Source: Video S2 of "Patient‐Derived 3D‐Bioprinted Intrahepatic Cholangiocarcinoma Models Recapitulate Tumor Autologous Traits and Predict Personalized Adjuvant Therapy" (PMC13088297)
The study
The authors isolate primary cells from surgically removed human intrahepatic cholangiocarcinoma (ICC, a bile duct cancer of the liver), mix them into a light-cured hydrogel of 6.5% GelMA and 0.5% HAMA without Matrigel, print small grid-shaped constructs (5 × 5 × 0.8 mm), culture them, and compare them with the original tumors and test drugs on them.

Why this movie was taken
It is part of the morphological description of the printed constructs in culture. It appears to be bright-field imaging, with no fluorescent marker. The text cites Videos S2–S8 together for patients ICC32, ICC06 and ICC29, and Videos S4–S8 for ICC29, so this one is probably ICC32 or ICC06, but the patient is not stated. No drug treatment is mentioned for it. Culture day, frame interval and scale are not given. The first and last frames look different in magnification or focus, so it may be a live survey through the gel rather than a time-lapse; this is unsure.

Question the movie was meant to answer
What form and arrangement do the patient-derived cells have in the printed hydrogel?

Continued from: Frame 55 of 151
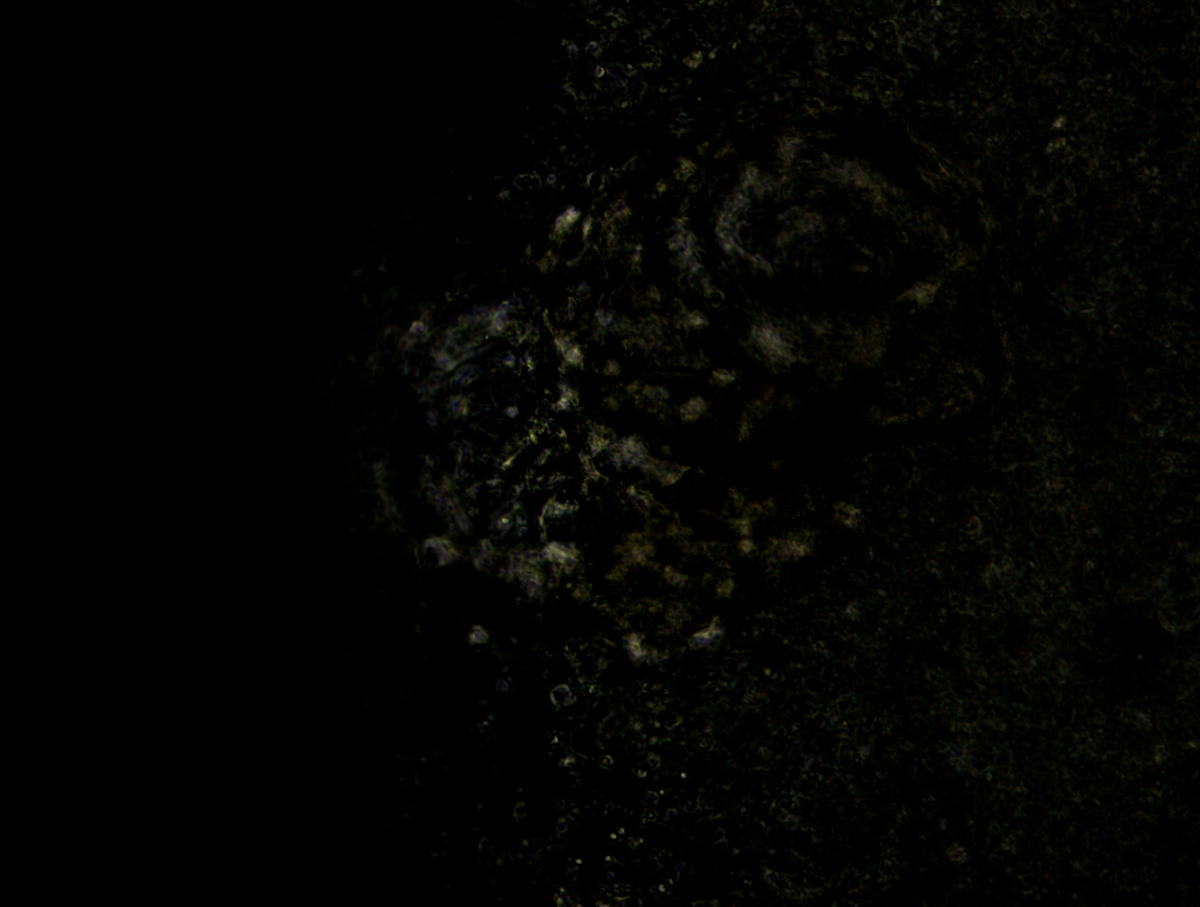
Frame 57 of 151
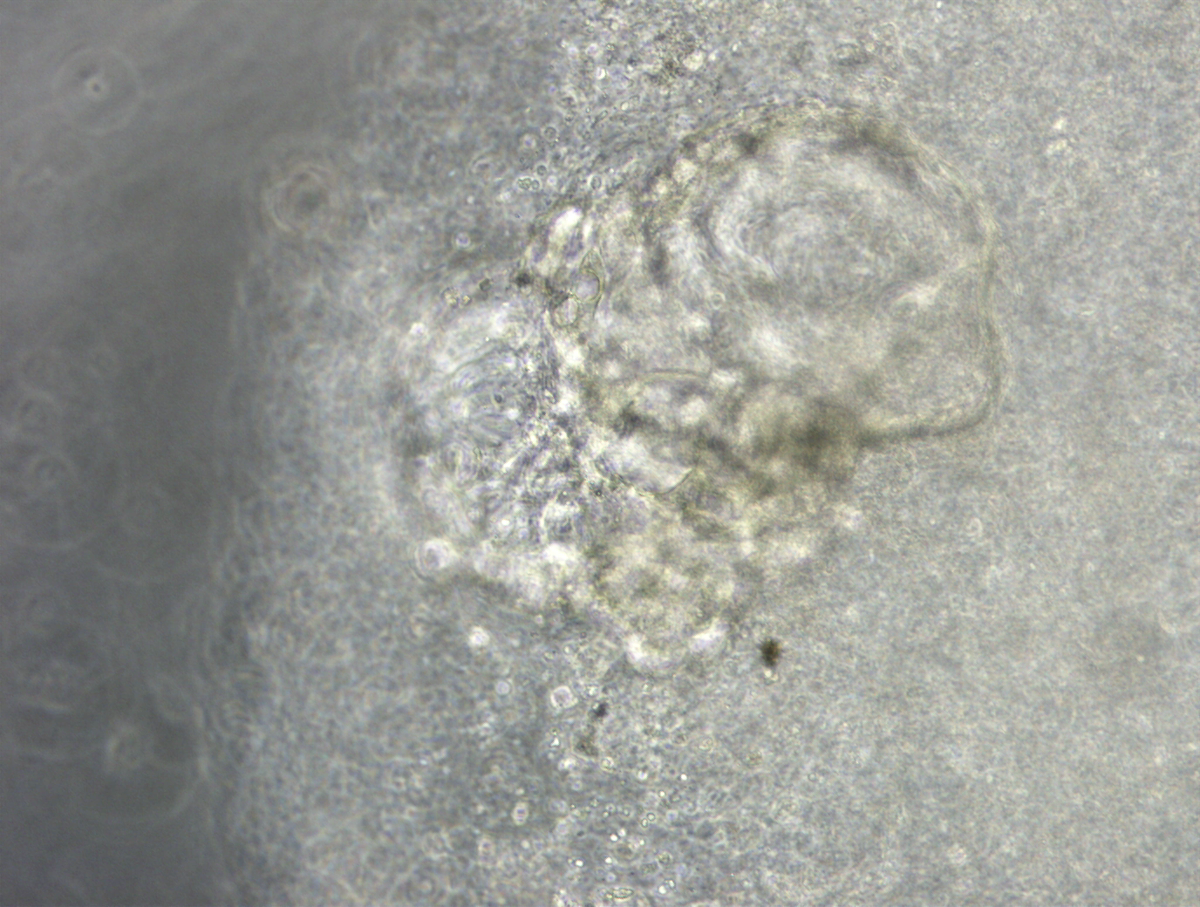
The tumor mass keeps the same layout as the light returns, so the cells did not grow or rearrange. It can now be read as the first cluster at about twice the magnification: a smooth large lobe and, next to it, the second lobe, whose out-of-focus face appears as a crowded, uneven region of rounded profiles. The focus lies between the two levels seen earlier. The large lobe's thin, continuous border around a paler interior fits an epithelial sheet held under tension by cell junctions, perhaps around fluid, but the whorled contours inside could be folds of that wall or cells at another depth. The dense patch below is probably overlapping cells or trapped dead material.

Grainy gel continues past the second lobe on its edge side, so the mass is embedded near a sloping edge rather than bulging out of the gel. The bright points seen in the dim view match the brightest spots here, which fits low light or short exposure and not a cell signal. Viability remains unknown.

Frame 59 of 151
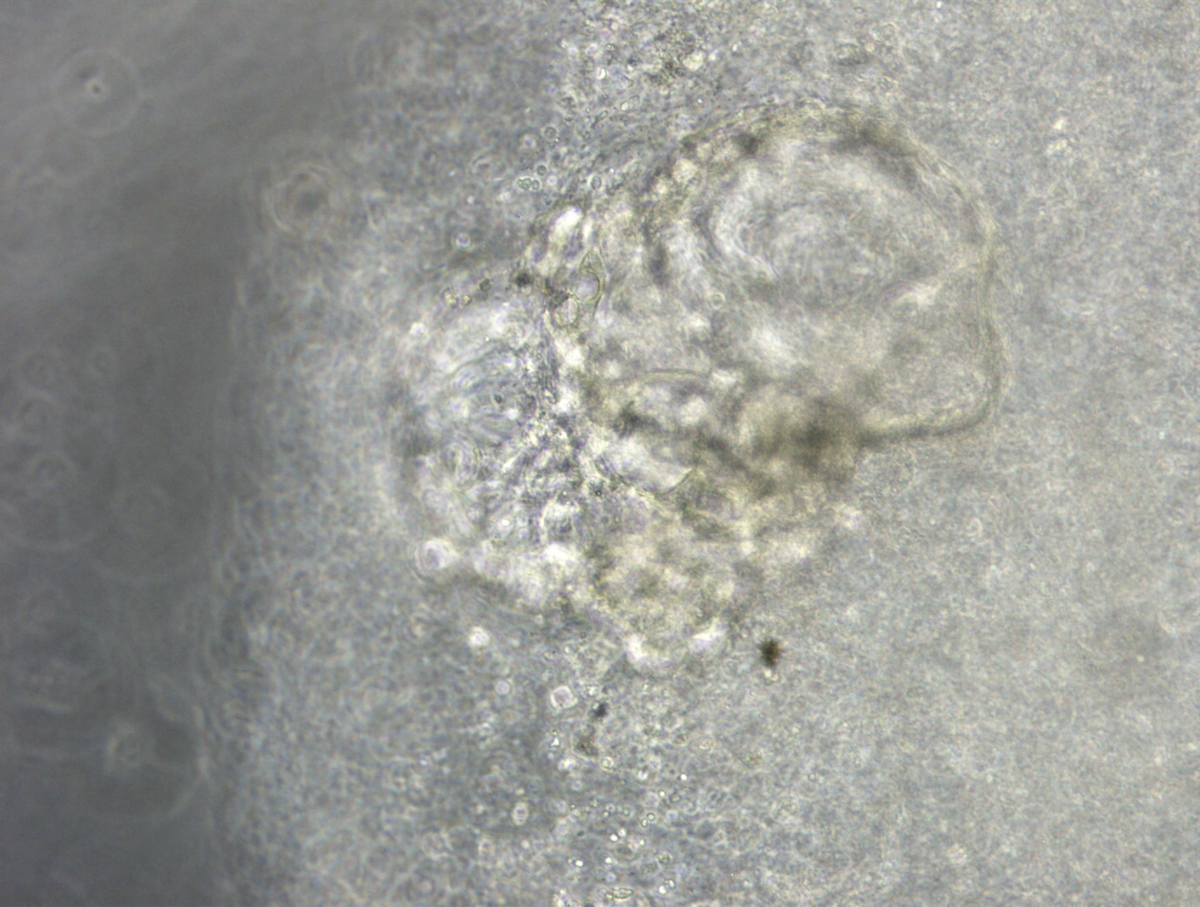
The tumor mass does not visibly change: the smooth lobe, the second lobe's crowded face and the dense patch between them keep their outlines, and no cell divides, rounds up, detaches or moves. Even the small granules among the crowded profiles hold their places, so they are probably anchored in cells or trapped in gel rather than drifting in free liquid. Over what is probably a fraction of a second of live viewing, this says nothing about growth or viability.

The steady view does show that the crowded region is mixed. Where the two lobes meet, a few sharply outlined, tapered bodies with clear interiors sit among blurred round profiles. They could be vacuolated or stretched cells, small fluid-filled spaces between cells, or non-living fragments. The second lobe had a clear rim in the first view, so its present disorder is partly a matter of focus. The tapered bodies themselves suggest an uneven seam between two organized lobes, though a tissue fragment carried over from surgery could look the same.

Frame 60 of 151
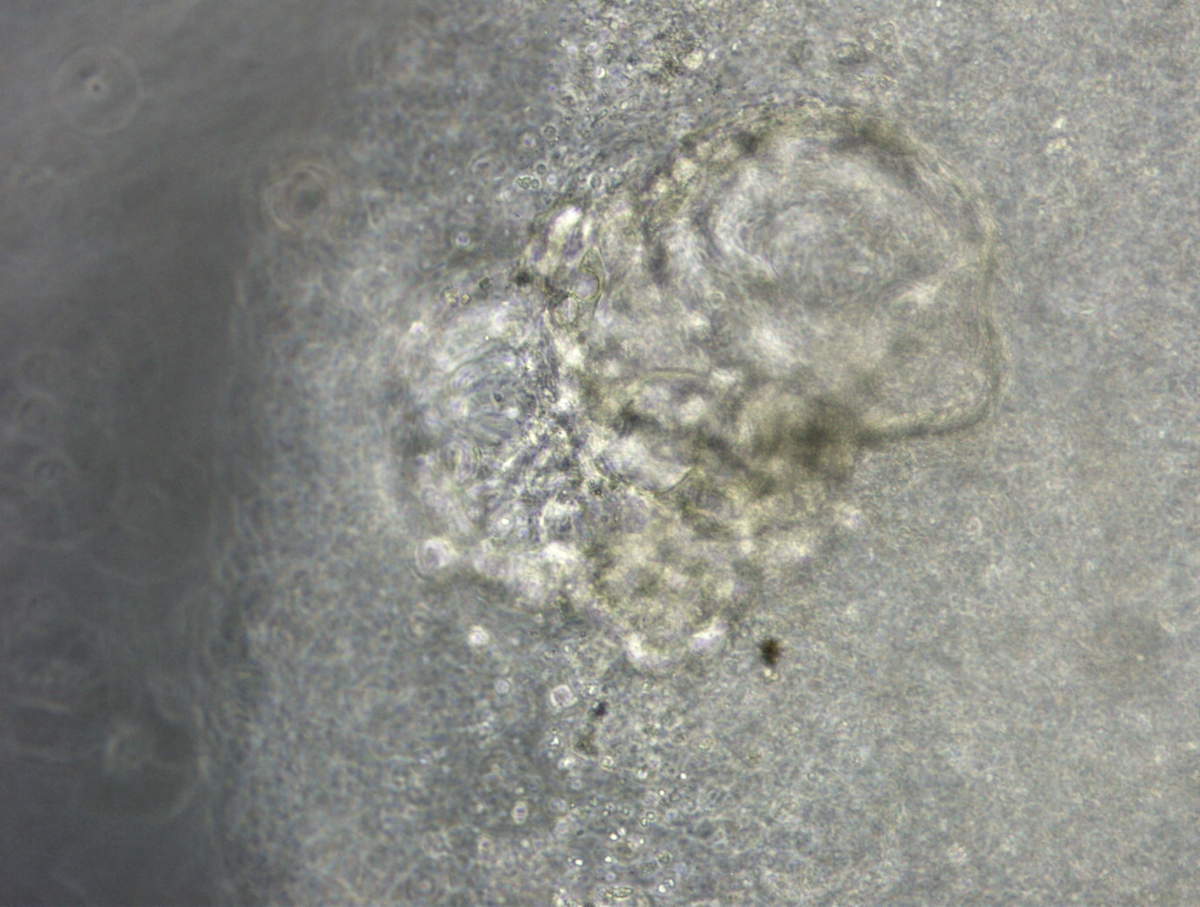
The tumor mass does not visibly change. The lobe's border, the tapered clear-centred bodies where it meets the crowded region, and the fine granules among the rounded profiles all keep their places. The whole view dims slightly, gel and cells alike, which points to lighting or exposure rather than a cell response. One frame is probably too short for division, migration or lumen swelling to show, so this adds nothing about growth or viability.

What the frame does support is that lobe and crowded region lie together as one body without visible slippage between them. Cell junctions, shared matrix or simple confinement by the gel could each hold them, and stillness cannot tell these apart.

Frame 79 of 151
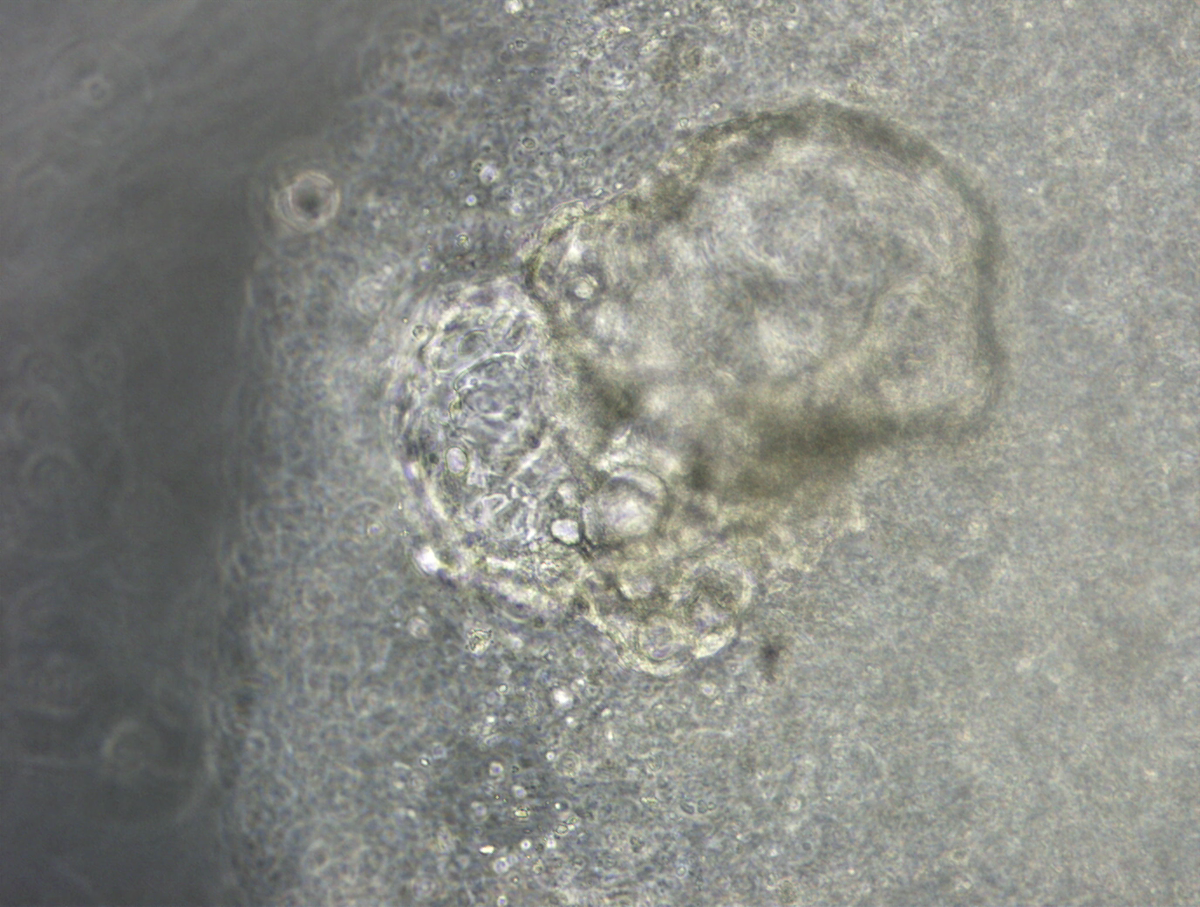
The tumor mass is built from several rounded lobes at different depths. It stays still for most of the interval. Then the focus shifts quickly: the crowded region sharpens into the second lobe with its continuous rim, as the large lobe's inner whorls fade, its border broadens and a dark particle in the gel blurs. The cells have therefore not reorganized, and the level is close to that of the first view.

The second lobe's interior is filled with short, curved and angular contours. These could be packed cells in a wall seen face-on, or shed cells and debris in a cavity. Beside it lies a smooth, clear sphere, which could be a small fluid-filled cyst, a large vacuole or a swollen, dying cell. A smaller rimmed lobe lies nearby.

Such lobes could arise by budding, by fusion of neighbouring clusters, or from gland pieces kept from the tumor; human cholangiocarcinoma organoids filmed elsewhere do fuse and bud [PMC7903752]. Their smooth rims favour cohesion throughout the mass, but lumens and viability remain unproven.

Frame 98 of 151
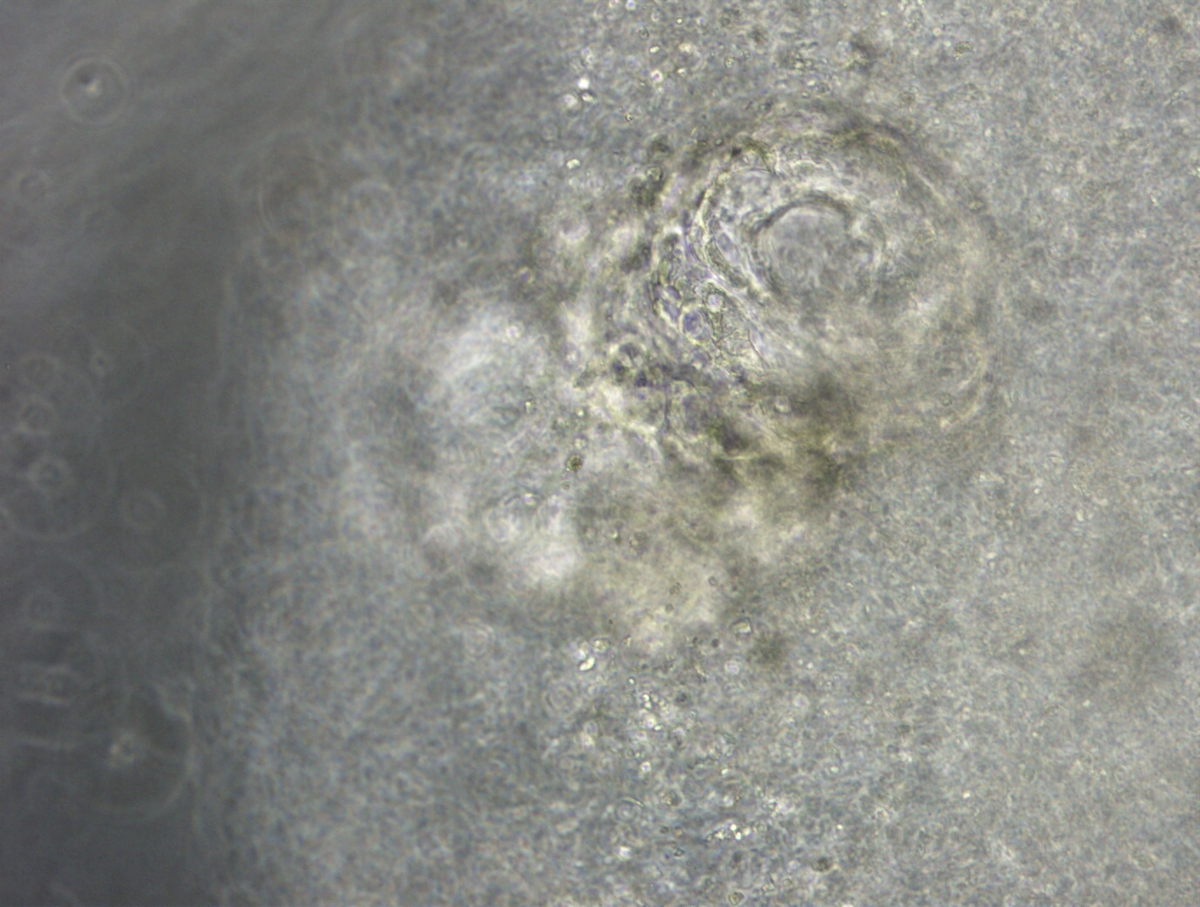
The tumor mass stays put while the focus travels through it, revealing that the large lobe extends to a different depth from its neighbour. The second lobe, its clear sphere and the smaller rimmed lobe blur together, and then the large lobe's flank sharpens into crowded, small rounded-to-polygonal profiles. Distant gel specks change focus too, so the cells have not reorganized.

These profiles look like a cobblestone of closely packed cells, as in an epithelial sheet seen partly face-on, although vesicles could add to the pattern. This corrects my picture of a mostly smooth lobe: part of that smoothness came from viewing its wall out of focus. The narrowing, nested contours fit successive levels of a dome, or folds in its wall. The innermost ring could be the cap or a small cavity, so a lumen is still unproven.

The patch at the lobe's base stays dark across several depths, favouring thick cell material or trapped debris over a focus effect.

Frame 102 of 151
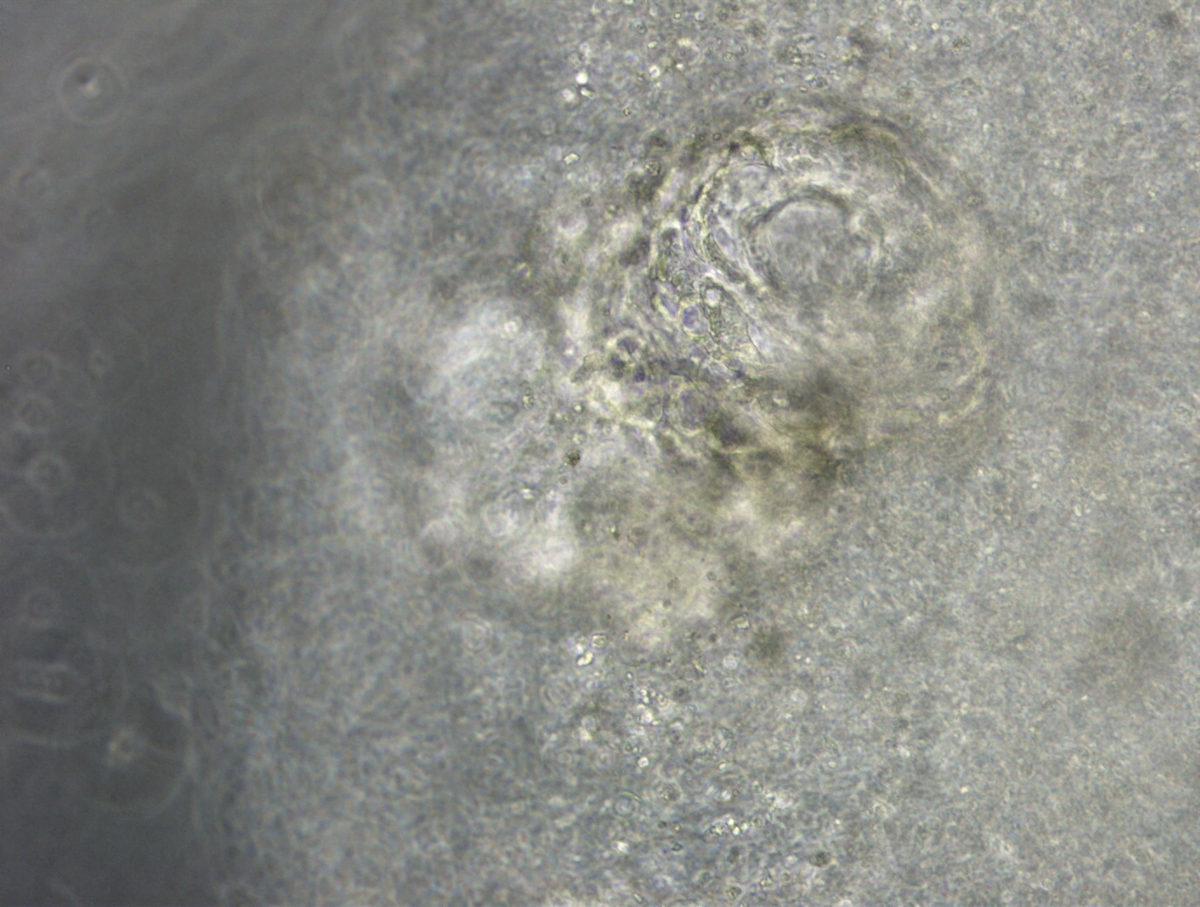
The tumor mass does not visibly change. The profiles on the large lobe's flank, the innermost ring and the dark patch at the base keep their relative places, and no cell divides, detaches or moves. The whole view shifts very slightly, gel included, so this is not cell movement, and the interval adds nothing about growth or viability.

The nearly steady focus does refine the cobblestone I described. Only some flank profiles are rounded; others are narrow and elongated, curving alongside the inner ring, and between them lie wider clear patches with granular borders. The narrow profiles could be cells flattened along a curved wall or seen edge-on, or creases in a folded sheet. The clear patches could be large vacuoles, gaps between cells or thin parts of the wall. This unevenness fits tumor epithelium less regular than a normal duct lining, but without membrane or nuclear markers, individual cells cannot be identified with confidence.

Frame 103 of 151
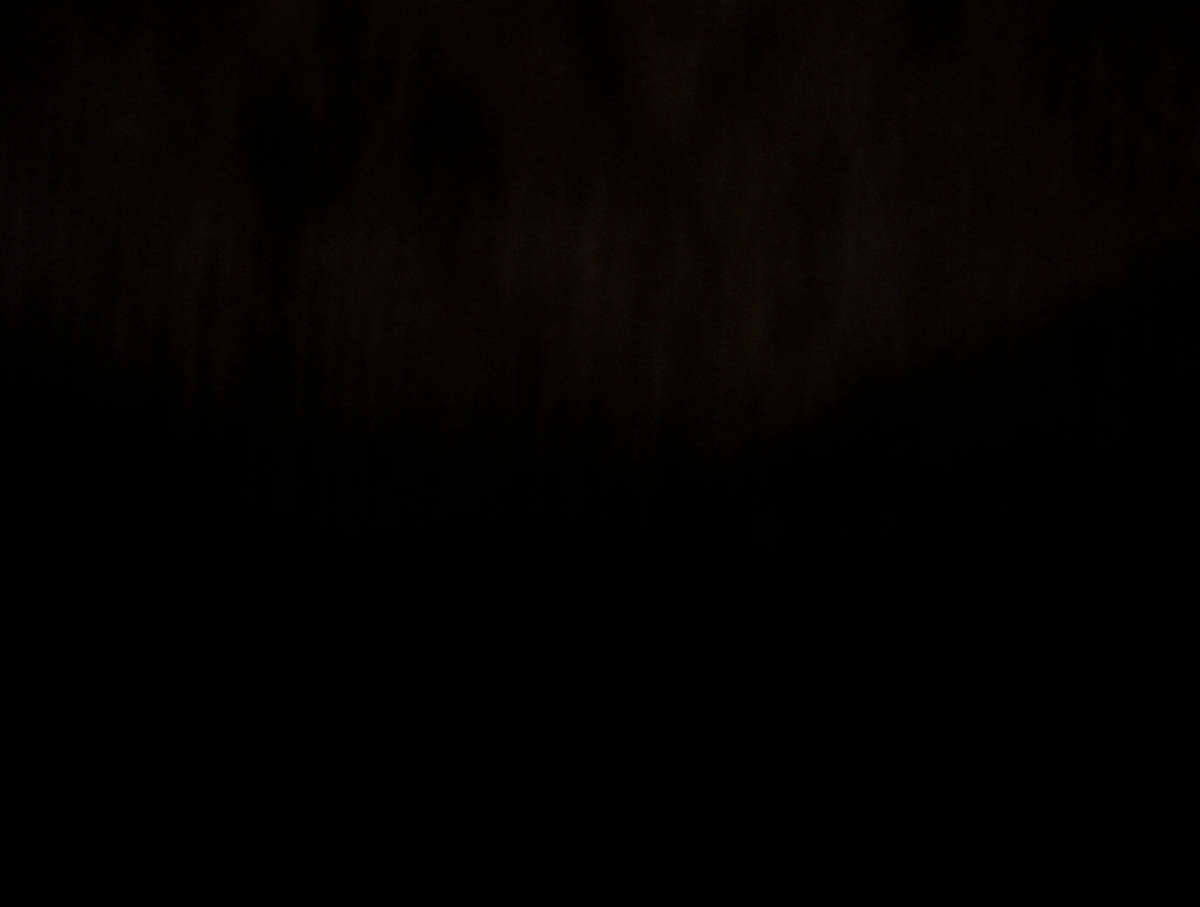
The tumor mass cannot be followed here. It was intact one frame earlier, and now almost no light reaches the camera, so this is an interruption of the view and not a cell response. Death, dispersal or invasion could not remove a cohesive, gel-embedded body in one step, nor darken the surrounding gel along with it.

The little light that remains is drawn into parallel streaks, as in the earlier break, so the construct or optics are probably being moved, perhaps to a new field or magnification. This is a second sign that the movie is a live survey, and the stillness just before it still says nothing about growth or viability.

Two darker blurred patches in the residual light could be dense clusters that block light, but shadows or uneven illumination would look the same, so they cannot be counted as cells. Whatever appears next should not be assumed to be the same mass unless its lobes can be matched.

